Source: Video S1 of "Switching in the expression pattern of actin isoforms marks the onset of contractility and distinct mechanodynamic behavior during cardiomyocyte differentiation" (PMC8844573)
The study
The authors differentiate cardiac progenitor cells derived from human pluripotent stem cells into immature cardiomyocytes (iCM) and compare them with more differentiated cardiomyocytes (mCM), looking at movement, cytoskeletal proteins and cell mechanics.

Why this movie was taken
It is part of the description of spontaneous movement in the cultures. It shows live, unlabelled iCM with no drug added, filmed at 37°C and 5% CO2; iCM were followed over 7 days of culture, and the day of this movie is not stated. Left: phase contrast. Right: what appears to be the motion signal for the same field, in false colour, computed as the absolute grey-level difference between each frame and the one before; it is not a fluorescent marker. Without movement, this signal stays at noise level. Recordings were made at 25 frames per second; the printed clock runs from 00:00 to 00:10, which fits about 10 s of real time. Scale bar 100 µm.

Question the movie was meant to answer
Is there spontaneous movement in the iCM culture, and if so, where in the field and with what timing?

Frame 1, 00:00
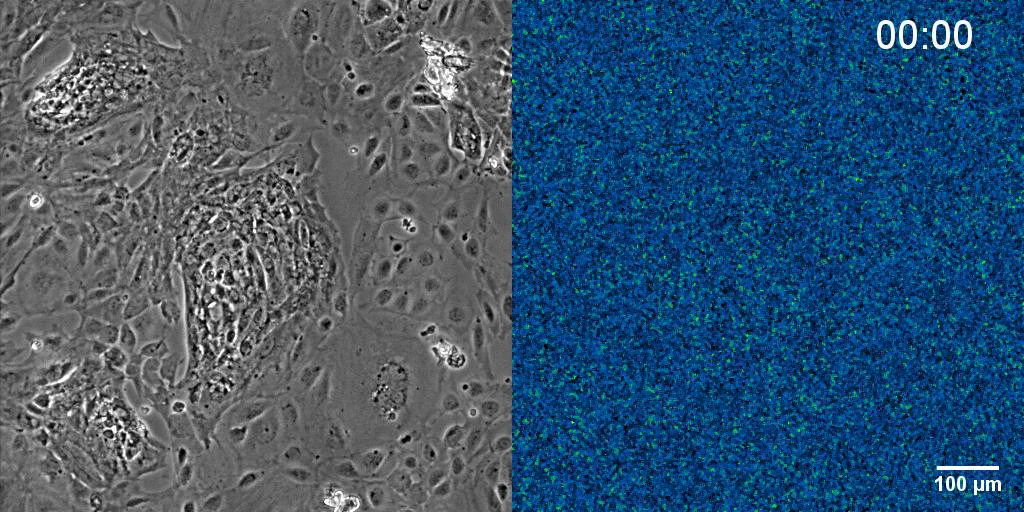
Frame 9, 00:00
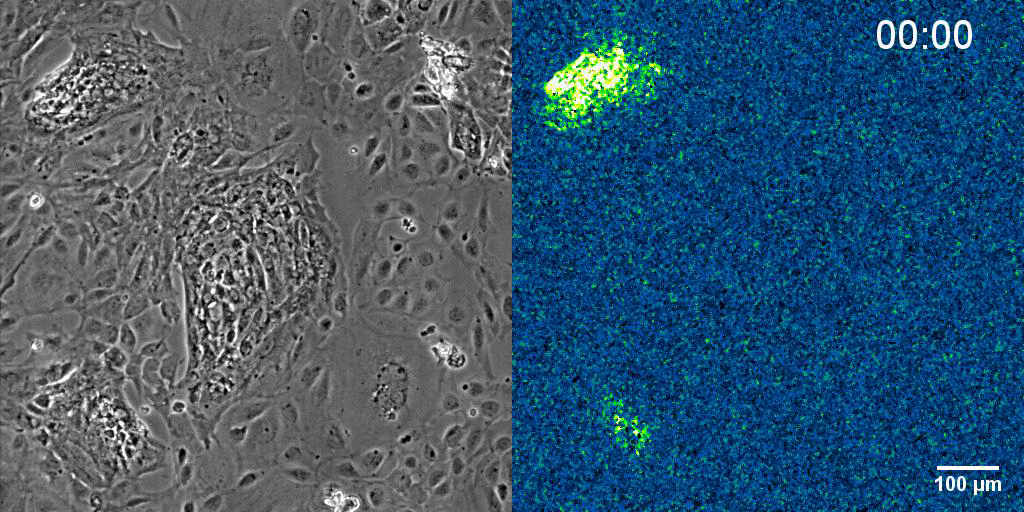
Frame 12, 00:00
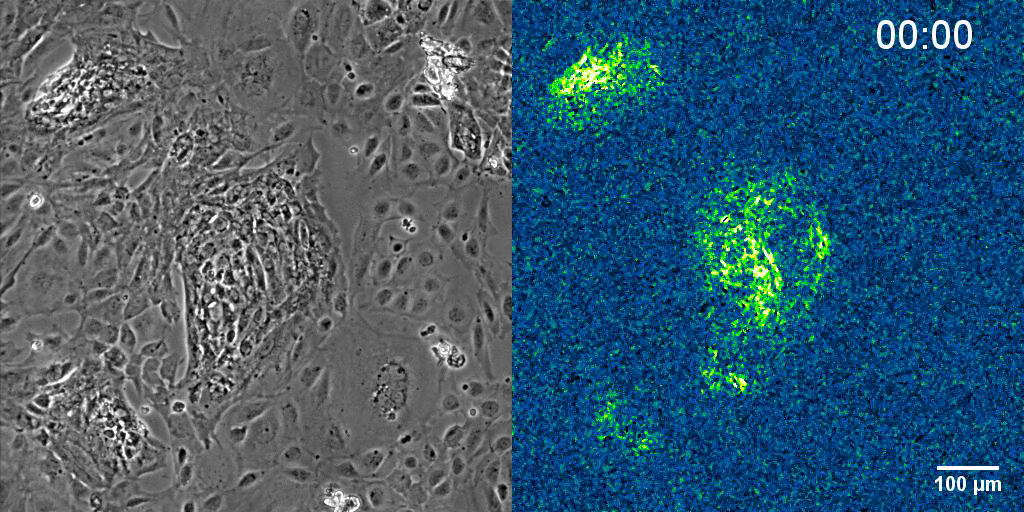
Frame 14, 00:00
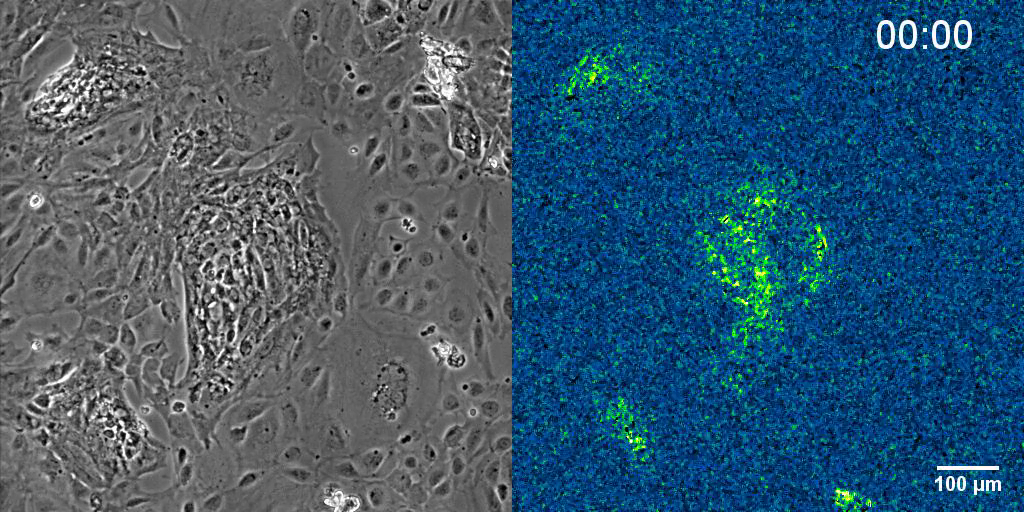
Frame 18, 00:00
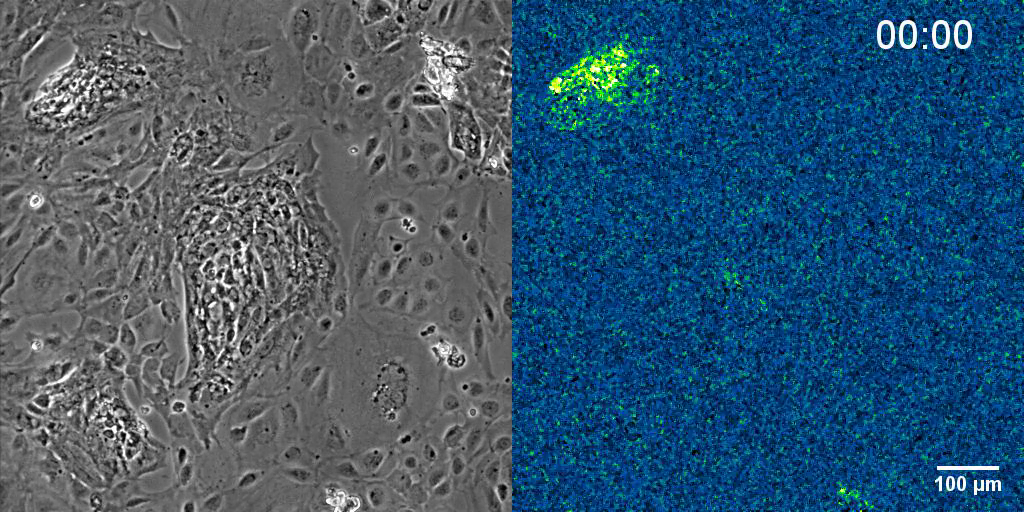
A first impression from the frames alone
Four separated sites keep one firing order across unequal pauses, with very slow delays and no visible movement between them. In all three beats the lower cluster moves first, then the upper cluster, the largest cluster and the bottom-edge clump, although the two beat intervals differ (about 3.6 and 4.8 s) and no site fires alone in the pauses. The delays over rough image distances imply only a few millimetres per second or less along each link. That is much slower than usual conduction in a cardiomyocyte sheet and much faster than calcium diffusing from cell to cell. Known work shows that non-contractile cells can relay excitation over limited distances. The flat cells may be a slow, silent electrical bridge, which would make these immature sites one functional network before they form a continuous contractile tissue. A shared source outside the field is the main alternative.

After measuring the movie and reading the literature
Separate beating heart-cell islands fire in fixed order
In one dish of very young human heart cells, four islands that look out of step all beat once per cycle in the same order in 3 of 3 beats, with long pauses between them, so they seem to be linked or driven together, although how is untested.

What is missing comes first. Nothing here records voltage or calcium, blocks gap junctions or shows a wider field, so the mechanism is untested. The evidence is one field, four sites and three beats.

What is seen is clear. In 3 of 3 volleys the lower cluster of young human heart cells moves first, then the upper cluster, the large cluster and a clump at the bottom edge, although the cycles last 3.6 and 4.8 s. No site fires alone in either pause. The raw images give the same order. Independent clocks could not do this; the sites are coupled or share a driver.

The delays are not fixed: the sequence takes 453, 636 and 566 ms. Two of three links, lower-upper and large-bottom, rank the beats the same way in 10 of 10 re-measurements. The upper-large link does not do so reliably, and two links agreeing over three beats has a one-in-six chance. Joint slowing is only a lead.

The strongest link is upper to large. In 3 of 3 beats the upper cluster moves last on its right side, and the large cluster moves first at its top-left corner, which faces it. The first link is weaker. The upper cluster starts on its left or middle, not at the edge facing lower, and lower starts at its right or middle. A curved path or a driver beyond the left border could explain both. Nor is the route simply shortest: lower and large are 113 µm apart, yet large follows 330-440 ms later.

Straight gaps of 173-424 µm give apparent speeds of 1-2 mm/s, which include each island's own response time. The middle of the lower-upper and large-bottom gaps shows no shift before the next site fires, with a tested limit near 0.05 pixel. Against full silence, the large cluster's top shifts by 0.03-0.04 pixel before it fires, and tugging spreads after contraction. Pulling therefore remains possible for upper to large.

I favour slow electrical relay through cells that do not visibly contract: about 75% for upper to large, 45% for the whole chain. Whether the bridge is passive cells or excitable immature heart cells cannot be told.

The paper already shows one volley and delays of hundreds of milliseconds, and calls this lack of synchronicity. The more mature sheet starts within 4-16 ms. Relay through fibroblasts is known: 11 ms across two of them. What remains new is modest: in this field, the delayed islands repeat one order, one-to-one.

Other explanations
1. A driver or curved path outside the field feeding lower and upper separately, then upper to large: about 30%. For: upper starts on its left side, near the image border, not facing lower; lower and bottom also lie near borders. Against: nothing decisive; co-varying delays could arise here too.

2. Gap cells are excitable but non-contracting iCM or progenitors rather than passive cells: about 30%, a form of the relay and not separable here. For: granular tissue between upper and large; uneven marker levels in iCM. Against: no marker or voltage in this field.

3. Mechanical triggering: about 10%. Possible for upper to large: large's top shifts 0.03-0.04 px before it fires and tugging spreads later. But that small shift is already present while only lower has moved. No shift in mid lower-upper or large-bottom gaps, with a detection limit near 0.05 px.

4. Independent pacemakers: under 3%, refuted within this clip; coupled oscillators with phase lags remain possible (about 10%, overlapping with relay).

5. Artefact: under 2%; raw images agree.

6. Cell-to-cell calcium diffusion: very unlikely; established speeds of tens of µm/s are far too slow.

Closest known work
Nearest opened: PMC8844573 (source) has the same clip, one volley and the 200 ms delay, read as asynchrony.

Nearest mechanism opened: PMC3123623 (passages). Two cardiomyocytes joined by one or two fibroblasts synchronise with added delay; two fibroblasts over 180 µm gave 11 ms (0.016 m/s). Same: non-contracting cells link beating cells and slow the signal. Differs: single cells on a chip, electrical recording, about tenfold faster.

PMC12909674 (review, opened): fibroblast inserts pass excitation up to 300 µm in rat cultures, citing Gaudesius 2003 (original not opened). The lower-upper gap here is 424 µm, but a direct path there is unproven.

PMC10891142 (simulation, opened): fibroblast bridges between unconnected myocytes give 1:1, intermittent or no response.

PMC4710702 (partly opened) and PMC7765075 (partly opened): calcium synchrony within iPSC clusters, and conduction time in continuous strips.

PMC8178324, PMC8313529: abstracts only.

What is left as new: in one field, the order repeats 1:1 in 3 of 3 beats across unequal cycles, and upper's late side faces large's early corner.

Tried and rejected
Contracting bridge in the gaps: none above noise. Beat in the upper-right clump: none reproducible (z up to 3.2). Direct lower-to-large short cut: 113 µm gap but long delay, and entry at the other end. Constant delays: rejected, total 453-636 ms. All three links slowing together: tested and narrowed to two of three. Direct lower-to-upper path: entry sides do not support it. Rate dependence: cannot be tested, as the interval before beat 1 is unseen. A first geometry script failed; a check replaced it.

